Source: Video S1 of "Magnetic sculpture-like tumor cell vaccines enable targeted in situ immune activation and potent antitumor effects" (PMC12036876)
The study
The authors treat cultured tumour cells with a concentrated ferric chloride (FeCl3) solution, compare them with untreated and paraformaldehyde-treated cells, and test the treated cells as material for a whole-cell cancer vaccine in mice.

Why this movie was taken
It is part of the basic description of what FeCl3 treatment does to cells. PLC-PRF-5 cells, a human liver tumour line that the paper uses as its typical epithelial-like cells, were grown in a glass-bottomed culture plate for 12 h. Freshly prepared 100 mM FeCl3 was added and imaging began immediately. This is a single-panel, label-free phase contrast view: there is no fluorescent marker, and grey levels reflect optical differences within the cells. The printed clock runs from 0 to 159.656 s over 17 frames, about 10 s apart; the methods also give a 10 s interval but a duration of 1 min. Whether the first frame precedes contact with FeCl3 is not stated. No scale bar is visible in the frames seen.

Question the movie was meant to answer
Does the appearance of living cells change after 100 mM FeCl3 is added, and if so how, where in the cell and how soon?

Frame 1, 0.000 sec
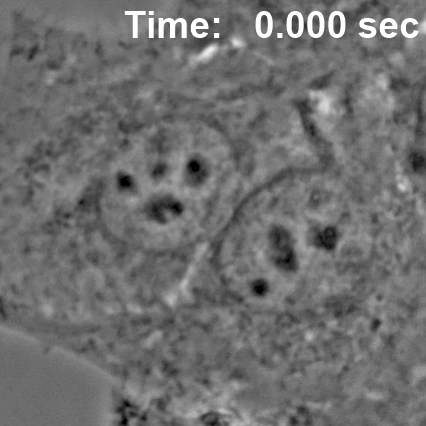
These PLC-PRF-5 liver tumour cells are spread in close contact on the glass, beside a patch of bare substrate. Two large interphase nuclei dominate the view, probably in neighbouring cells, since a dense curved line and a bright cleft between them look like a cell border. Each nucleus holds several compact, phase-dark nucleoli, where ribosomal RNA is made and packed with protein; large, multiple nucleoli are common in fast-growing tumour cells. The surrounding nucleoplasm is nearly even, as expected when chromatin is hydrated and dispersed, and the nuclear envelope is only a faint rim. The granular cytoplasm presumably contains mitochondria, vesicles and endoplasmic reticulum, which phase contrast alone cannot tell apart.

Living cells keep this organisation through an intact plasma membrane, ion pumping and near-neutral pH. Concentrated FeCl3 challenges all three: its solutions are strongly acidic and add osmotic load, and Fe3+ binds phosphates and carboxylates on nucleic acids, lipids and proteins, so it could precipitate or crosslink them. The movie asks where that shows first, and how fast.

At clock zero the cells look intact, with no rounding, blebbing or coarse chromatin clumping. Whether iron has already reached them is unknown, so this is a working baseline rather than a proven untreated state.

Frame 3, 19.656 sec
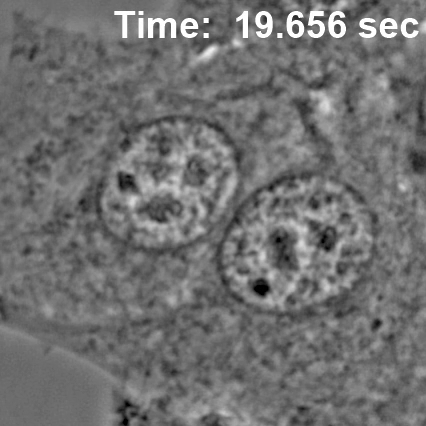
Chromatin in both nuclei has abruptly separated into coarse, dense clumps with paler spaces between them, and a dark, continuous rim now marks each nuclear edge. Almost all of this happened after 9.656 s; before that the chromatin texture had only just begun to sharpen. Such a rapid shift, in step in both nuclei, fits physicochemical precipitation rather than apoptosis, which takes far longer. Probably protons, Fe3+ or both have crossed the membranes, neutralising DNA phosphates and aggregating nuclear proteins; acetic acid alone condenses chromatin and makes nuclei stand out (PMC11792252). Hyperosmotic water loss also clumps chromatin (PMC6973338), but nuclear area has fallen by only about 2-3%, so shrinkage is unlikely to be the sole cause.

The nucleoli do not all follow together. Most of those in the first nucleus have lost about a third of their contrast, while the second nucleus's large nucleoli have paled only slightly and the compact one in each nucleus stays very dark. The cytoplasm becomes only a little more granular; the bright cleft fades, but the free cell edge holds. The curved line I called a cell border follows the second nucleus's edge for much of its length, so that part may be nuclear envelope.

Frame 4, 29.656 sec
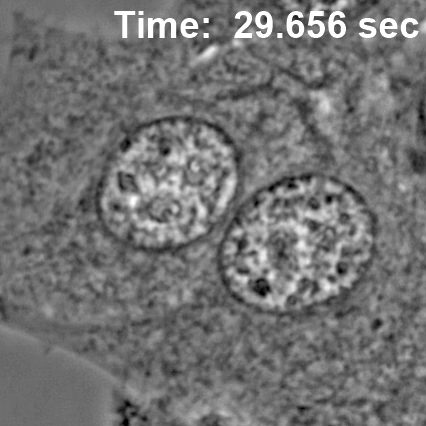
Chromatin keeps condensing while the nucleoli lose their distinctness, so the nuclear reaction is still at full strength: this 10 s brings nearly as much added clumping as the previous one and even more nucleolar change. In the second nucleus, clumps become darker and more sharply separated, especially as beads along the envelope. Heterochromatin is normally tethered to the lamina there, so it is probably aggregating in place; Mg2+ alone drives chromatin into foci along the nuclear membrane and nucleolus in permeabilised cells (PMC3694102). The spaces between clumps brighten enough to make each nucleus paler overall than the cytoplasm, as if material had gathered into the clumps or left the nucleoplasm.

The large nucleoli of the first nucleus nearly blend into the clumped chromatin, and those of the second follow a few seconds behind. The compact nucleolus of the first nucleus has paled to a dark-edged shell, and its counterpart in the second has begun to lighten, so they look delayed rather than spared, perhaps because denser material is penetrated more slowly. Lower contrast does not prove that RNA or protein has left.

Both nuclei are drawing in slightly, to about 3-4% below their starting area, so mild water loss or network contraction accompanies the clumping. The cytoplasm becomes clearly more granular and the bright cleft disappears, while the free cell edge neither retracts nor blebs.

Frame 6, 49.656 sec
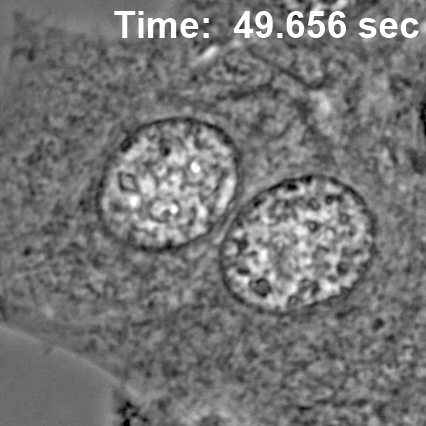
The nucleoli are now the main site of change, while the chromatin pattern laid down earlier mostly stays in place. They do more than fade: the larger nucleoli of the first nucleus, dark at the start, now have interiors paler on average than the nucleoplasm, and small bright spots sharpen within them. The second nucleus's large nucleoli reach about the same grey as their surroundings. Nucleolar material has probably spread out, been extracted or been rearranged until it is less dense than the precipitated chromatin around it, although phase halos could exaggerate the reversal.

The second nucleus's compact nucleolus pales over about 20 s to a dark-edged body with a grey interior, the path its counterpart in the first nucleus took earlier. It was delayed rather than spared, but the change is still incomplete: its interior stays much darker than the nucleoplasm, whereas its counterpart's now matches it. The remaining outlines may be condensed perinucleolar heterochromatin, although phase contrast also exaggerates edges.

Clumps keep their arrangement, suggesting a precipitated, gel-like network that could be crosslinked by Fe3+. The nuclei nevertheless go on contracting slowly, to about 4-6% below their starting area, and a thin bright strip begins to show between their facing envelopes. The cytoplasm coarsens a little more and the free cell edge holds.

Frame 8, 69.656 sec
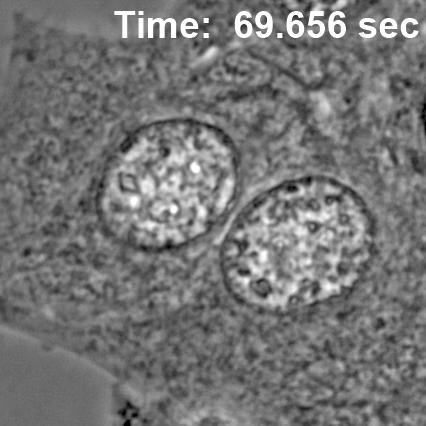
The visible rearrangement inside the nuclei has largely run its course, yet both nuclei keep contracting. Individual chromatin clumps, the shells of the compact nucleoli and the bright spots of the first nucleus keep their arrangement and contrast over 20 s, while nuclear area slips by nearly another 2%, to about 6-8% below the start. A fixed pattern drawn gently inward fits a precipitated, possibly Fe3+-crosslinked network that squeezes out fluid as it tightens, as many gels do; continuing osmotic water loss would look much the same. Stillness alone cannot prove crosslinking.

The clearest new feature lies in the narrow gap between the facing envelopes, where the thin strip becomes a longer, brighter line beside the second nucleus. It is not the bright cleft seen at the start, which lay farther along the presumed cell border and has not reappeared. The two nuclei have drawn apart very slightly, so their contraction is probably opening a low-density space here. A changing refractive-index step would also strengthen the line through the phase halo.

Cytoplasmic texture barely changes further. The free cell edge still neither retracts nor blebs, so the cell outline is preserved.

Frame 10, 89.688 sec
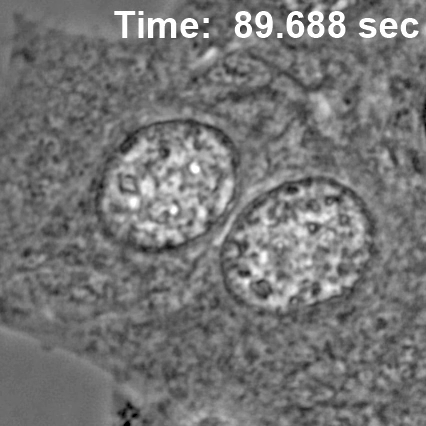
The cells are now close to a standstill, because the nuclear contraction has ended along with the visible clumping. Both nuclei reach their smallest area near 80 s and show no further shrinkage. Over 20 s the chromatin clumps, the envelope-bound beads, the shells of the compact nucleoli and the bright spots of the first nucleus all keep their arrangement. A few clumps and rims look slightly softer, but a small focus change could explain that, so I would not read it as chromatin dispersing again.

The bright line between the nuclei persists at about full strength without clearly widening, as expected if contraction opened it and has now stopped. The larger cytoplasmic features also stay put. Living cells usually shift vesicles and mitochondria over such times, so organelle transport has probably slowed or ceased, through energy failure, a gelled cytoplasm or both; however, the cytoplasm also changed little in the first 10 s, so the movie gives only a weak baseline for this. The free cell edge is still in place, so the cells look arrested in their spread form rather than disintegrating, which resembles fixation but does not establish its chemistry.

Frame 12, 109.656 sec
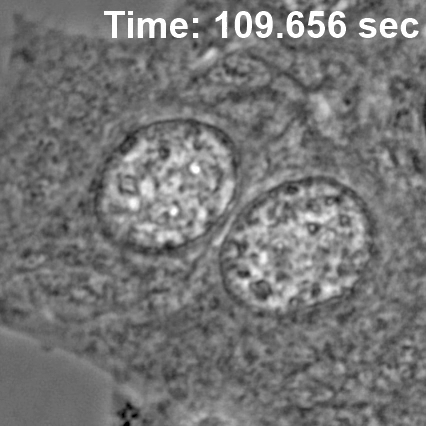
The contraction now reverses slightly: both nuclei grow by about 1.5-2% in area over these 20 s. Chromatin clumps, envelope-bound beads, nucleolar shells and the bright spots of the first nucleus keep their relative arrangement, so the frozen pattern is stretched outward rather than rearranged. The lower edge of the first nucleus moves furthest, and the line between the nuclei becomes thinner and fainter as the gap closes. The surrounding cytoplasm does not enlarge in the same way, which argues against a simple change of magnification.

Slow water uptake is one possible cause, if membranes that have become leaky let ions and water redistribute; elastic recoil of the precipitated network is another. Contrast softens in nuclei and cytoplasm together, so a focus shift probably contributes and could account for part of the apparent growth.

The larger cytoplasmic features stay in place, consistent with a stable precipitate or gel. Fe3+ could still be binding and crosslinking within this network without changing its appearance. The free cell edge remains intact, with no blebbing or retraction.

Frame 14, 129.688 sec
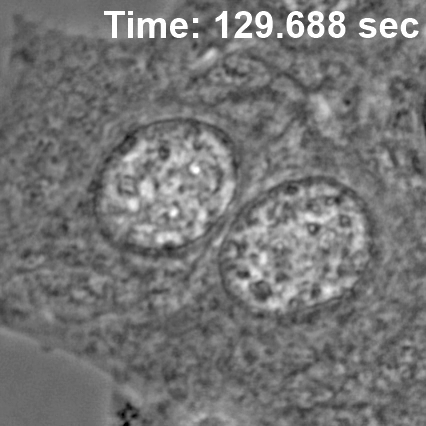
The nuclei continue to enlarge slowly, by about another 1.5-2%, while the pattern inside them stays frozen. Every recognisable chromatin clump, nucleolar shell and bright nuclear spot can still be matched to its earlier neighbours, as can the coarse cytoplasmic features. Loose chromatin and vesicles would normally have jostled or drifted in the minute since the contraction stopped tightening the pattern, so this persistence favours a lasting gel or precipitate, whether or not Fe3+ crosslinks hold it.

The line between the nuclei thins and fades further, while the lower rim of the first nucleus becomes broader and sits further out. Both fit nuclei that regain part of the area lost earlier and close the gap between them. Slow water uptake through leaky membranes could drive this, but nothing here reports water movement. Rims, bright spots and cytoplasmic texture all soften at the same time, so focus drift may explain part of the change.

The free cell edge is unchanged, with no sign of lysis, blebbing or detachment.

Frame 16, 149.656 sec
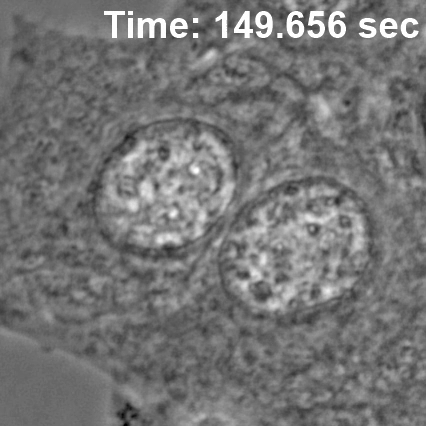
The cells settle again as the slow enlargement of the nuclei comes to an end: the first nucleus gains less than 1% in area over these 20 s and the second does not change measurably. The same chromatin clumps, nucleolar shells and bright nuclear spots stay in register, as do the coarse cytoplasmic features, so the arrangement has now held for about 80 s, longer than the rapid nuclear reaction took. This fits a stable gel or precipitate, but phase contrast cannot show whether Fe3+ is still binding or crosslinking inside it.

The line between the nuclei dulls a little more where they lie closest, while its lower part remains visible. The first nucleus has regained most of the area it lost and the second only part of it, so the two networks may differ in stiffness or in how freely water moves. Fine detail softens again across nuclei and cytoplasm alike, so focus drift could also account for some of this.

The free cell edge still holds without blebbing or retraction. The outline is therefore preserved, although that does not prove the plasma membrane is still a working barrier.

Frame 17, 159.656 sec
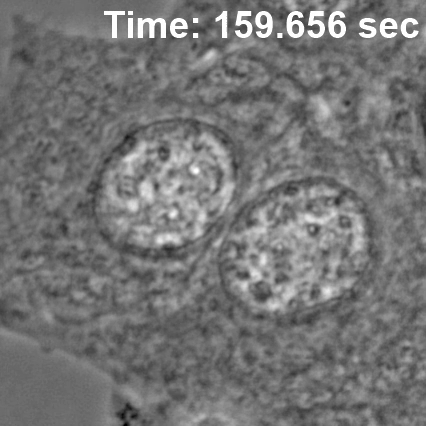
The cells end the movie arrested, with no visible change over these last 10 s. Chromatin clumps, nucleolar shells and the bright spots of the first nucleus stay in register, as does the coarse cytoplasm, so this arrangement has held for about 90 s. The line between the nuclei neither fades further nor reopens, and both nuclei now keep their size, so the slow enlargement has stopped.

Across the movie, the nuclei respond first and most strongly: chromatin clumps mainly between about 10 and 30 s on the clock, and the nucleoli lose their contrast by about 50 s, the larger ones of the first nucleus ending paler than their surroundings. The cytoplasm coarsens less. More slowly, the nuclei contract by roughly 6-8% in area until about 80 s and then partly re-expand, while the free cell edge holds throughout. This order fits rapid acid- or Fe3+-driven precipitation that locks the internal pattern, followed by slower movement of water or relaxation of the network. Without an acid-only or osmotic control, the movie cannot separate those causes, and stillness alone proves neither crosslinking nor cell death.

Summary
Living PLC-PRF-5 cells keep their chromatin hydrated and their nucleoli dense with RNA and protein. Concentrated FeCl3 probably disrupts this as protons, Fe3+ or both cross the membranes, neutralise nucleic acid charges and aggregate proteins.

At clock 0, both nuclei have even nucleoplasm and dark nucleoli; by 9.656 s the chromatin texture has only begun to sharpen. By 19.656 s, chromatin has separated into coarse clumps and a dark rim outlines each nucleus; about 90% of the clumping is complete by 29.656 s. The spaces between clumps brighten, so the nuclei become paler overall than the cytoplasm. The large nucleoli blend in between about 30 and 40 s, and those of the first nucleus then become paler than their surroundings. By 49.656 s the slowest compact nucleolus is a dark-edged shell, still darker inside than the nucleoplasm. The cytoplasm coarsens less.

More slowly, both nuclei contract by roughly 6-8% in area until about 80 s, and a bright line opens between their envelopes. From about 90 to 150 s the first nucleus regains most of that area and the second only part, while the line fades and the internal pattern stays in register. Focus drift probably adds to the late softening. The free cell edge never retracts or blebs. The cells therefore end in a fixed-looking state, probably a precipitate or gel, though neither crosslinking nor death is shown.

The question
Yes, the cells' appearance changes, mainly in the nuclei: chromatin becomes coarsely clumped, the envelope becomes sharply outlined, and nucleoli lose or even reverse their dark contrast. The cytoplasm changes less and the spread outline is preserved, while nuclear area dips by several per cent and partly recovers. The frames at 0 and 29.656 s show the contrast; 9.656 and 19.656 s bracket the main onset, 79.656 s shows the nuclei at their smallest, and 149.656 to 159.656 s show the final plateau.

The movie answers how and where clearly for this field, but how soon only partly. The main onset falls within one 10 s interval on the clock, while the moment of FeCl3 contact is unknown. With two nuclei in view and no control, it cannot establish generality or cause.

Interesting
1. Two bright spots in the first nucleus (89.688 s) lie where dark nucleolar material was at 0 s, and its larger nucleoli as a whole have turned from darker to paler than the nucleoplasm. They may have lost material or become less dense than the clumped chromatin. I am sure of the reversal in contrast, but not of the cause, because phase halos could contribute; a third spot has no clear nucleolar origin. Quantitative phase imaging with fibrillarin, nucleophosmin and RNA labels would test this.

2. The compact nucleolus changed later than the large ones in each nucleus, and later and less completely in the second nucleus than in the first, although chromatin clumped in step in both. Packing or composition may slow or limit the change. The difference is visible, but its cause is a guess. Faster imaging of many nuclei, with pH and iron sensors and an acid-only control, could separate these.

3. The nuclei contract after their chromatin pattern is set and later partly re-expand, while the nearby cytoplasm does not follow the late expansion. A gel that squeezes out fluid and then takes it up again, or delayed entry of ions and water through leaky membranes, could do this. I am fairly sure of the contraction, and less sure of the size of the recovery because focus softens. Three-dimensional imaging of labelled envelopes with a membrane-leak dye and an osmotic control would tell.

